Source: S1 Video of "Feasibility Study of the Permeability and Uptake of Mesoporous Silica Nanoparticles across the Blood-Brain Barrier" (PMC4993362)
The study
The authors test how mesoporous silica nanoparticles, spherical or rod-shaped, bare or coated with a PEG-PEI copolymer, interact with two cell models of the blood-brain barrier: RBE4 rat brain endothelial cells and MDCK II dog kidney epithelial cells. They look at toxicity, uptake and transport across cell layers.

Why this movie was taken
It is a live-cell supplement to the uptake experiments, which otherwise rely on fixed cells, flow cytometry and surface plasmon resonance. MDCK II cells were stained for 5 minutes with CellMask Deep Red plasma membrane stain (red), then incubated with PEG-PEI-coated spherical nanoparticles at 20 μg/ml for 1 hour while being imaged. The nanoparticles carry the green dye FITC, which is dimmer in acidic surroundings. Single panel, 31 frames; the frame interval is not stated and no clock is printed. Scale bar 10 μm (printed in the last frame). Nuclei are not stained.

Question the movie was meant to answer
During incubation with the coated spherical particles, does green signal become associated with the cells, and if so, when and where relative to the red-stained membranes?

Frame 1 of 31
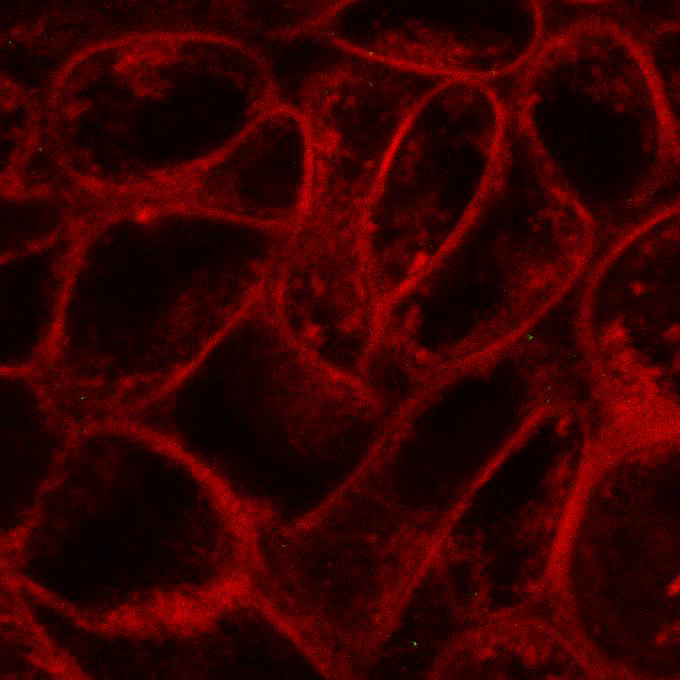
These MDCK II cells form a packed epithelial sheet in which neighbours press their lateral membranes together, and CellMask, an amphipathic dye that inserts into the plasma membrane, traces those shared borders as continuous outlines. Epithelial cells constantly pinch off plasma membrane as endocytic vesicles, sort it through endosomes, and recycle it or send it to lysosomes. That traffic is probably already carrying stain inward, since many cells hold CellMask-positive clumps and grainy patches inside their outlines. The broad patches between cells are more likely membrane cut obliquely or folded than thickened junctions. The large unstained interiors probably include the nuclei, which are not labelled.

The experiment probes whether this surface captures and internalises the coated particles. PEI is cationic, so it should favour binding to the negatively charged glycocalyx, while PEG tends to reduce sticking. Particles taken into acidifying endosomes would lose some FITC brightness, so uptake could be under-reported.

At this point the cells carry almost no particle load: FITC appears only as a few isolated specks, one beside a cell border, with no coating along membranes and no build-up inside. Such sparse specks could be first-arriving particles or detector noise, and one optical plane cannot tell whether they are bound, internalised or lying above the cells.

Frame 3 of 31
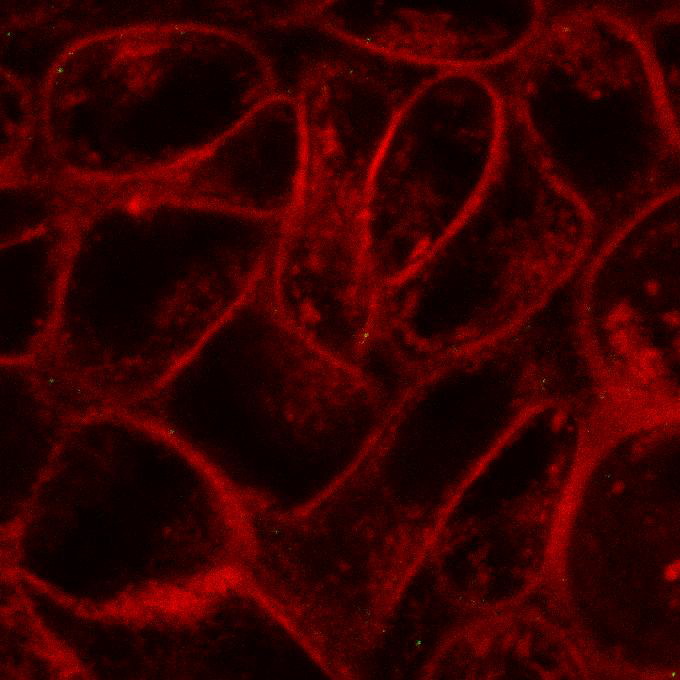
The cells are beginning to hold a few particles at their surfaces, but there is no wave of uptake yet. Several faint FITC specks recur at matching places on the cells, including one on the upper border of the sheet, one where membranes converge near its centre, and one on the curved border of a lower cell. Some shift along with the slightly moving sheet, which favours particles or small clusters attached to cells over the detector noise I allowed for earlier, at least for these. PEI binding to anionic surface sugars is a likely cause. The speck beside one border in the first frame fades, so it may have detached or left the focal plane.

Inside the cells, CellMask granules look more distinct and have rearranged, consistent with moving endosomes carrying stained membrane, though a small focus change could also contribute. FITC shows no clear build-up in these compartments, so internalisation is not demonstrated.

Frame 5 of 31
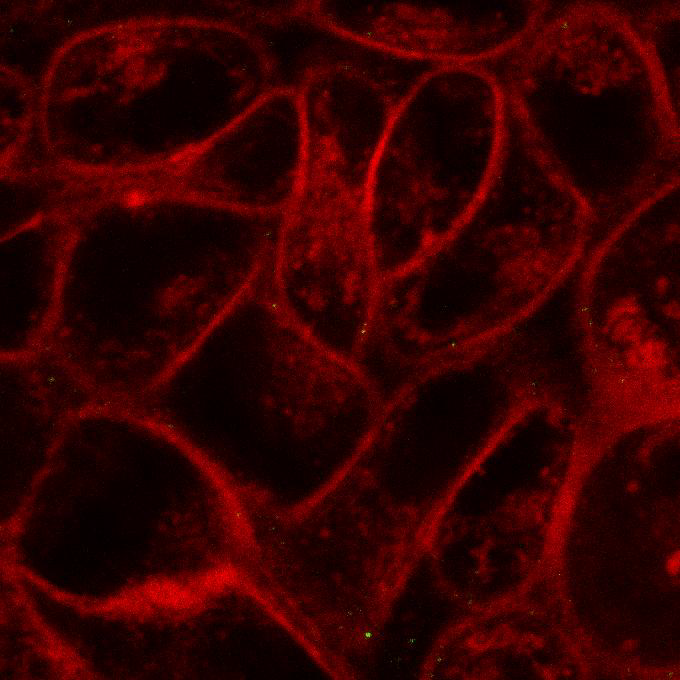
The MDCK II cells are collecting particles one at a time rather than taking them up in bulk. A bright FITC spot appears near the border of a lower cell and persists into the next frame, and another emerges on a lateral border near the centre of the sheet and also stays. The spots at the central membrane convergence and a few other sites remain, moving only slightly with the cells, so contact is probably adhesive, as expected if PEI binds the glycocalyx. Capture is not uniformly lasting: the spot on the upper-left cell's border fades, by release, focus drift or quenching in acidic endosomes, whereas the one on the curved border of a lower cell dims but keeps its place.

Inside the right-hand cell, the CellMask-stained clump changes from a coarse mass to curled, ring-like profiles as nearby vesicles shift, suggesting endosomal membrane rearrangement, though focus may contribute. FITC is not gathering there, so uptake into these compartments remains unproven.

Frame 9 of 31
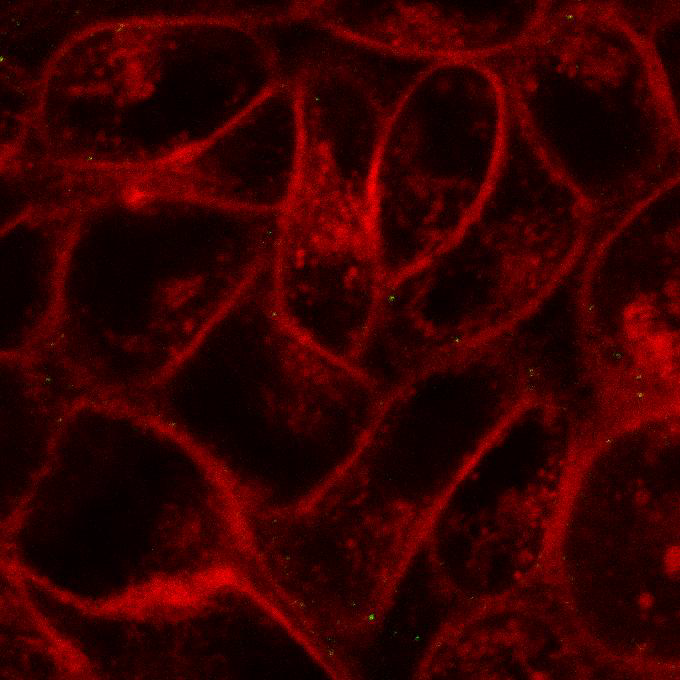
The MDCK II cells are holding more particles, and capture remains piecemeal and confined to small surface regions. A loose group of FITC spots collects over the stained membrane between the right-hand cells, just outside the CellMask-rich clump. Its brightest spot persists for several frames, then dims through quenching, a focus shift or loss. Another spot brightens gradually at the lower tip of the oval cell.

Some particles move once held. The lateral-border spot near the sheet's centre slides about 1 µm along its membrane late in the interval, so it is attached but not fixed. Near the lower cell, the bright spot creeps nearly 2 µm before pausing, while its neighbour barely moves. Sheet drift explains neither movement; the particles may be riding on moving membrane or travelling inside vesicles.

CellMask granules are now rounder and more distinct, especially along one side of the lower-right cell, consistent with stained endosomes accumulating, though focus may contribute. The ring-like profiles noted earlier are compact again, so they may have reflected a focus change. FITC still does not fill these compartments, and internalisation remains unproven.

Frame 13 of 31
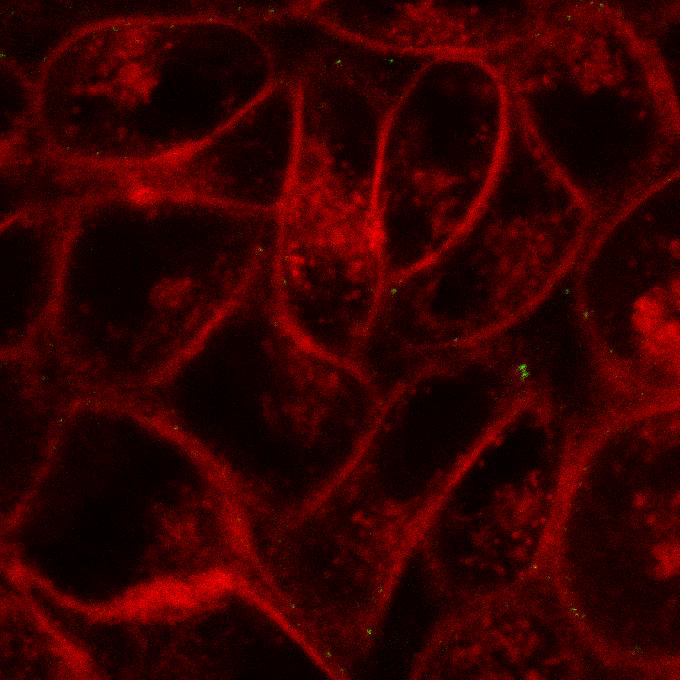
The MDCK II cells gain their first sizeable particle cluster, a step beyond the single spots seen so far. It appears within one frame where two faint FITC specks had been, just beyond the tip of a CellMask-stained border in the lower right of the sheet. It shifts by about 1 µm as it brightens, then settles as a compact, lobed cluster, so something is holding it. Particles probably aggregated on the surface or settled there as a clump, but gathering in a vesicle, or a clump drifting into focus, would look similar. Its strong FITC argues mildly against a very acidic compartment. The surrounding stain is too weak to say whether it is inside or outside a cell.

The sliding spot on the central lateral border moves another micrometre the same way while dimming, and a fresh speck appears on the same border. The creeping spot by the lower cell reverses, returning about 1.5 µm, so its motion is not steady transport in one direction.

A spot on the right-hand cell's border also persists before dimming, and the one at the oval cell's lower tip remains. The loose group beside the CellMask-rich clump fades as membrane staining there changes, so focus may explain the loss. The CellMask-positive endosome-like compartments still gain no clear FITC.

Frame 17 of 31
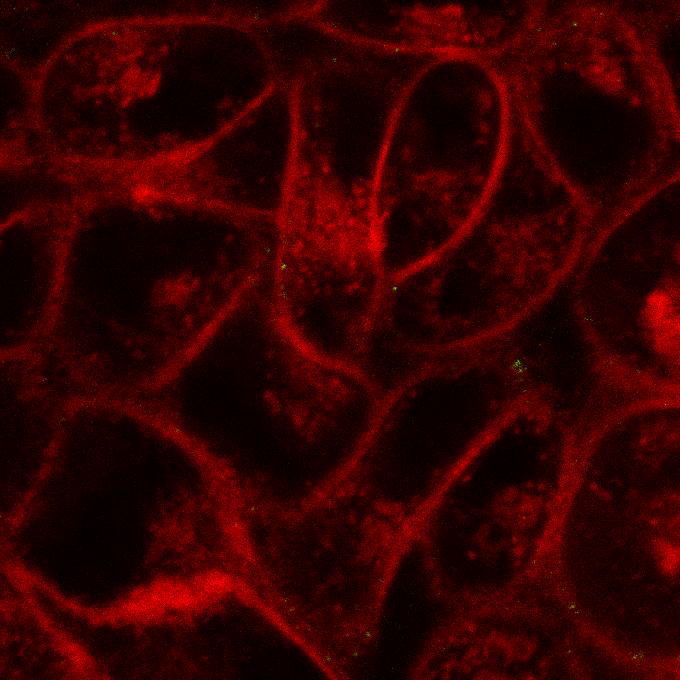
The MDCK II cells keep hold of their particles, and the load still sits at discrete sites rather than spreading into the cells. The large FITC cluster stays beyond the tip of the stained border and creeps only slightly, then dims, having lost about two fifths of its FITC by the end of the interval. It may be loosening, leaving the focal plane or entering an acidifying compartment. General bleaching is a weaker explanation because the spot at the oval cell's lower tip loses only about 15% over the same frames.

New arrivals concentrate on the lateral border near the sheet's centre. The spot that had been sliding there fades away, but the fresh speck higher up slides the same way, and further specks appear above it, one of them clearly brighter by the end. Several particles moving one after another along one membrane favour a flow of the surface, or of vesicles beside it, over chance movement. Spots along the right-hand cell's border fade, while a weak one near the sheet's lower-right corner slowly strengthens on a stained border.

CellMask granules keep rearranging, and some in the lower-right cell briefly stand out as bright, round bodies before blurring again. This fits mobile endosomes passing through the optical plane, so their apparent accumulation earlier may partly reflect focus. None clearly carries FITC, leaving uptake undemonstrated.

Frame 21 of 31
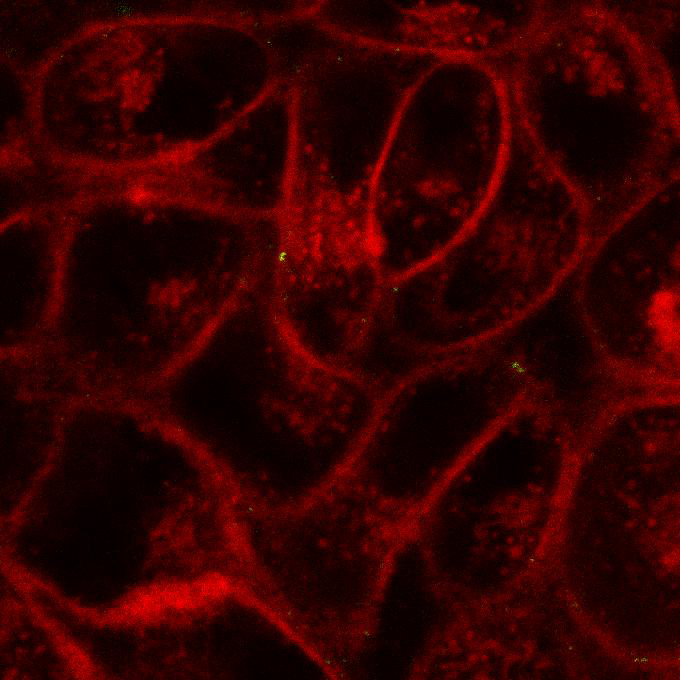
The MDCK II cells are gathering particles along a lateral membrane near the sheet's centre, where two cells meet. The existing FITC spot on this CellMask-stained border slides about 1 µm further along it, dimming. Meanwhile a second spot brightens above it and becomes compact and intense as the first disappears. The two are about 2 µm apart just before this, and the newcomer gains far more FITC than the first still had, so simple merging is unlikely; separate arrival from fluid or from another focal plane fits better. The overlap with CellMask places this load at or very near the membrane, without showing which side it is on.

The large cluster remains anchored and looks smaller and more compact, so its earlier loosening was not the start of complete loss. The spot at the oval cell's lower tip also stays, and the one on the lower-right corner border brightens. A faint FITC haze appears just beyond the outer edge of the upper-left cell, possibly a clump above or below the optical plane.

CellMask granules become more distinct in several cells at once, including the oval one. Endocytosed stain in vesicles fits, though a shared focus shift could sharpen them too. They still lack clear FITC, but acidic quenching could hide some uptake.

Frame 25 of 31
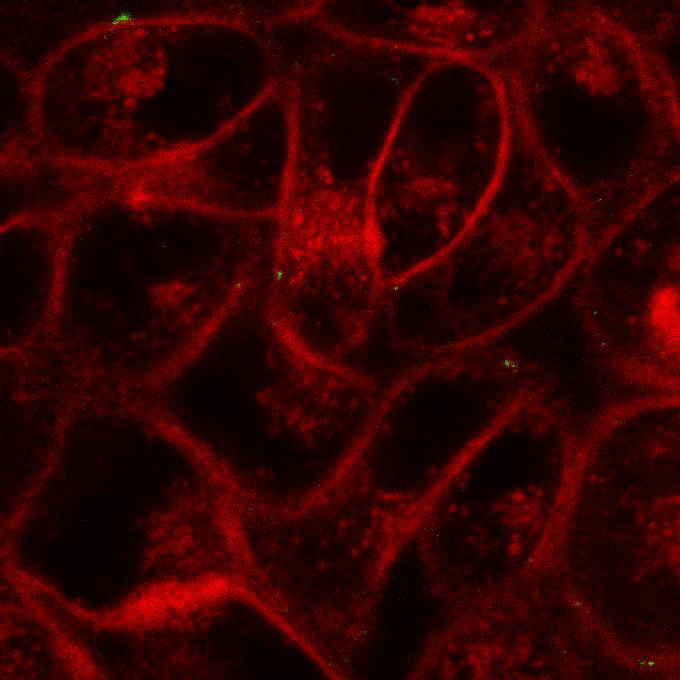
The MDCK II cells acquire a second sizeable particle cluster, this time along the outer edge of the upper-left cell. The faint FITC haze beyond that CellMask-stained border draws in over several frames, from about 1.5 µm away to under 1 µm, then more than doubles in brightness within one frame as it reaches the membrane. A clump settling from out of focus onto the cell fits best, though aggregation in place is possible. Its contact with the border suggests surface capture rather than uptake.

The spot on the lateral border near the sheet's centre creeps about 2 µm along the membrane, dimming, while the spot at the oval cell's lower tip stays put. Sheet drift cannot explain that difference. It follows the same direction as the earlier spots on this border, which supports sliding by surface flow or in a vesicle travelling beside the membrane; the dimming could be focus or acid quenching. The first large cluster shifts by less than 1 µm and is slightly dimmer.

CellMask granules in the oval cell regroup near its side membrane without clear FITC, so endosomal uptake remains unshown.

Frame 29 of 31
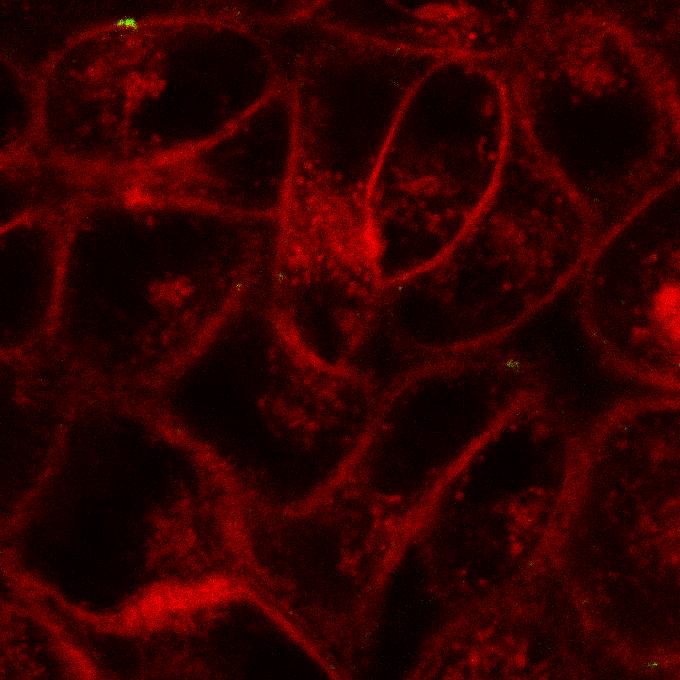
The MDCK II cells keep the particle clusters they have caught, while some smaller loads fade. The cluster on the upper-left cell's outer edge brightens further, then stays bright and compact, and it now overlaps the CellMask-stained border after shifting about half a micrometre inward relative to the membrane. That fits tighter adhesion, perhaps the start of wrapping, but one optical plane cannot show engulfment. The sliding spot on the central lateral border halts and dims abruptly midway, by focus, quenching or release. The first large cluster stays put and loses about a fifth of its FITC, while CellMask at the same place remains well above its surroundings. Stained membrane may therefore lie against it, though nothing shows that it has closed around it.

Stained granules are in motion: those inside the oval cell regroup from frame to frame and then scatter, while others line its side membrane, as expected of endosomal traffic. The broad patch in the neighbouring cell is still made of packed, shifting dots, best read as crowded vesicles, with apical microvilli seen end-on an alternative. No granule clearly carries FITC, so association is shown but uptake is not.

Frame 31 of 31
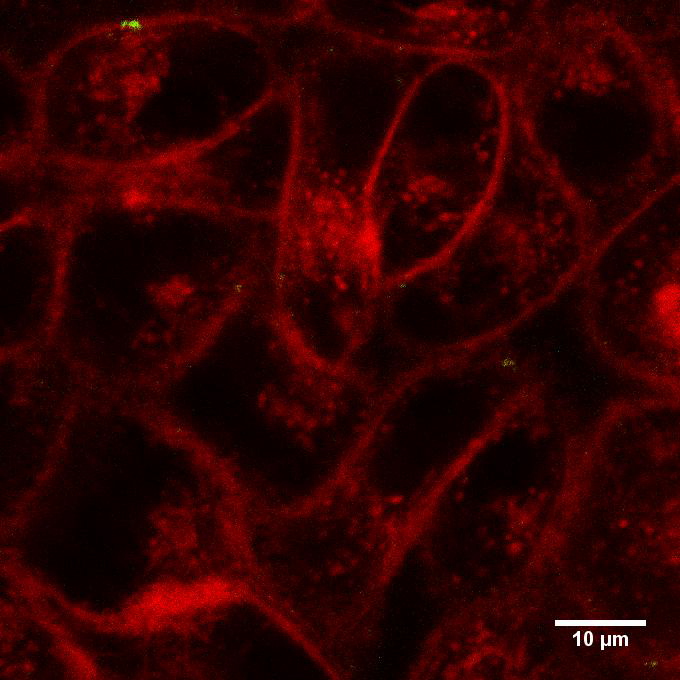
The MDCK II cells end the movie holding a few particle clusters at their surfaces while their endosomal traffic carries on without visible FITC. The cluster on the upper-left cell stays bright and overlaps the CellMask-stained border, creeping about half a micrometre along it. It has not pulled away into the cytoplasm, so the wrapping I suggested gains no support. The first large cluster drifts slightly but holds its remaining FITC. The spots at the oval cell's lower tip and on the central lateral border persist faintly, and one on a neighbouring border has brightened a little.

CellMask granules regroup inside the oval cell, and its neighbours show more distinct round bodies, partly perhaps through focus. The packed patch beside the oval cell keeps discrete granules at its margin, which favours crowded vesicles over microvilli.

Overall, FITC becomes associated with cells in sparse specks and clusters, mostly at or near stained membranes, but it does not build up steadily: detectable specks rose from 14 to about 50 by frames 10–13 and are now about 20, with the upper-left cluster holding over half of the remaining spot signal. Internalisation is not shown: acid quenching could hide it, and one optical plane cannot settle which side of the membrane the particles occupy.

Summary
MDCK II cells form a sheet joined along lateral membranes, which CellMask outlines. Their membrane traffic probably carries stain inward, where granules gather beside large unstained regions, probably nuclei. The particles' PEI coat is cationic and probably sticks to the anionic cell surface.

No clock is printed; if 31 frames span the hour evenly, each is roughly two minutes. At frame 1 the cells carry only isolated FITC specks. By frames 3–5 some persist and move with the sheet, suggesting attachment, and specks rise to about 50 by frames 10–13 before falling to about 20 at the end. A larger cluster appears at frame 10 beyond the tip of a border in the lower right; it stays, but loses over half its FITC by frame 31. Spots persist at the oval cell's lower tip and on a lower-right corner border, while those on a central lateral border slide along it, one after another. By frame 25 a bright cluster has settled on the upper-left cell's edge, remaining to frame 31. CellMask granules become more distinct and keep rearranging, without clear FITC.

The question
The movie answers this partly. FITC does become associated with cells: sparse specks by frames 3–5, a sizeable cluster at frame 10, and a second by frame 25 that still overlaps the upper-left cell's border at frame 31. Total speck signal does not climb steadily: it peaks around frames 10–14, falls, and recovers mainly through the second cluster. Most lasting signal lies on or beside CellMask-stained borders, at a few sites; the frame 10 cluster sits where staining is too weak to assign it to a cell. Uptake is not shown, since no cluster moves clearly into a cell and no granule clearly carries FITC. One weak hint is that the frame 10 cluster loses FITC while CellMask at the same place comes to stand out more, as closer membrane contact with acid quenching might produce; bleaching, focus and image compression could also contribute. Acid quenching could hide other uptake, and one optical plane cannot separate bound, internalised and overlying particles. Without a particle-free control, faint specks remain uncertain.

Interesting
1. The border shared by the oval cell and its neighbour develops a CellMask-rich spot between frames 5 and 17, persisting to frame 31. Beside it, the neighbour's packed granules brighten by about a third, while the oval cell's opposite border fades after frame 13. Net movement of stain into vesicles fits, as does a focus change. In MDCK cells, internalised receptors collect in perinuclear common recycling endosomes that lack Rab11, before Rab11-positive apical ones (PMC4873671). I am fairly sure of the enrichment, unsure of its cause. Z-stacks with transferrin and Rab11 markers would test it, with particle-free cells showing whether particles matter.

2. At least four FITC spots creep the same way along the central lateral border between frames 7 and 25, each at about 0.3–0.5 µm per frame, while the oval cell's tip spot stays within about 1 µm. A shared direction makes clumps swapping in focus unlikely. Surface flow or vesicles moving beside the membrane could carry them. Viruses on filopodia ride actin flow at 1–5 µm per minute (PMC2777510); at two minutes per frame these spots would be slower. Confidence is fairly high for the motion, low for its cause. Fast tracking, with actin inhibition and a surface-only FITC quencher, would separate these.

3. The frame 10 cluster lies at the edge of a wedge between three cells, where CellMask thins to about a third over the movie. Diffuse FITC there ends at two to three times that in equally dark cell interiors, so the wedge is probably a fluid-filled gap opening between cells and admitting particles. A sealed epithelium should restrict such access. This is moderately supported, because unstained cytoplasm above or below is possible; ZO-1 labelling, z-stacks, a free fluid dye and electrical resistance measurements would test it.

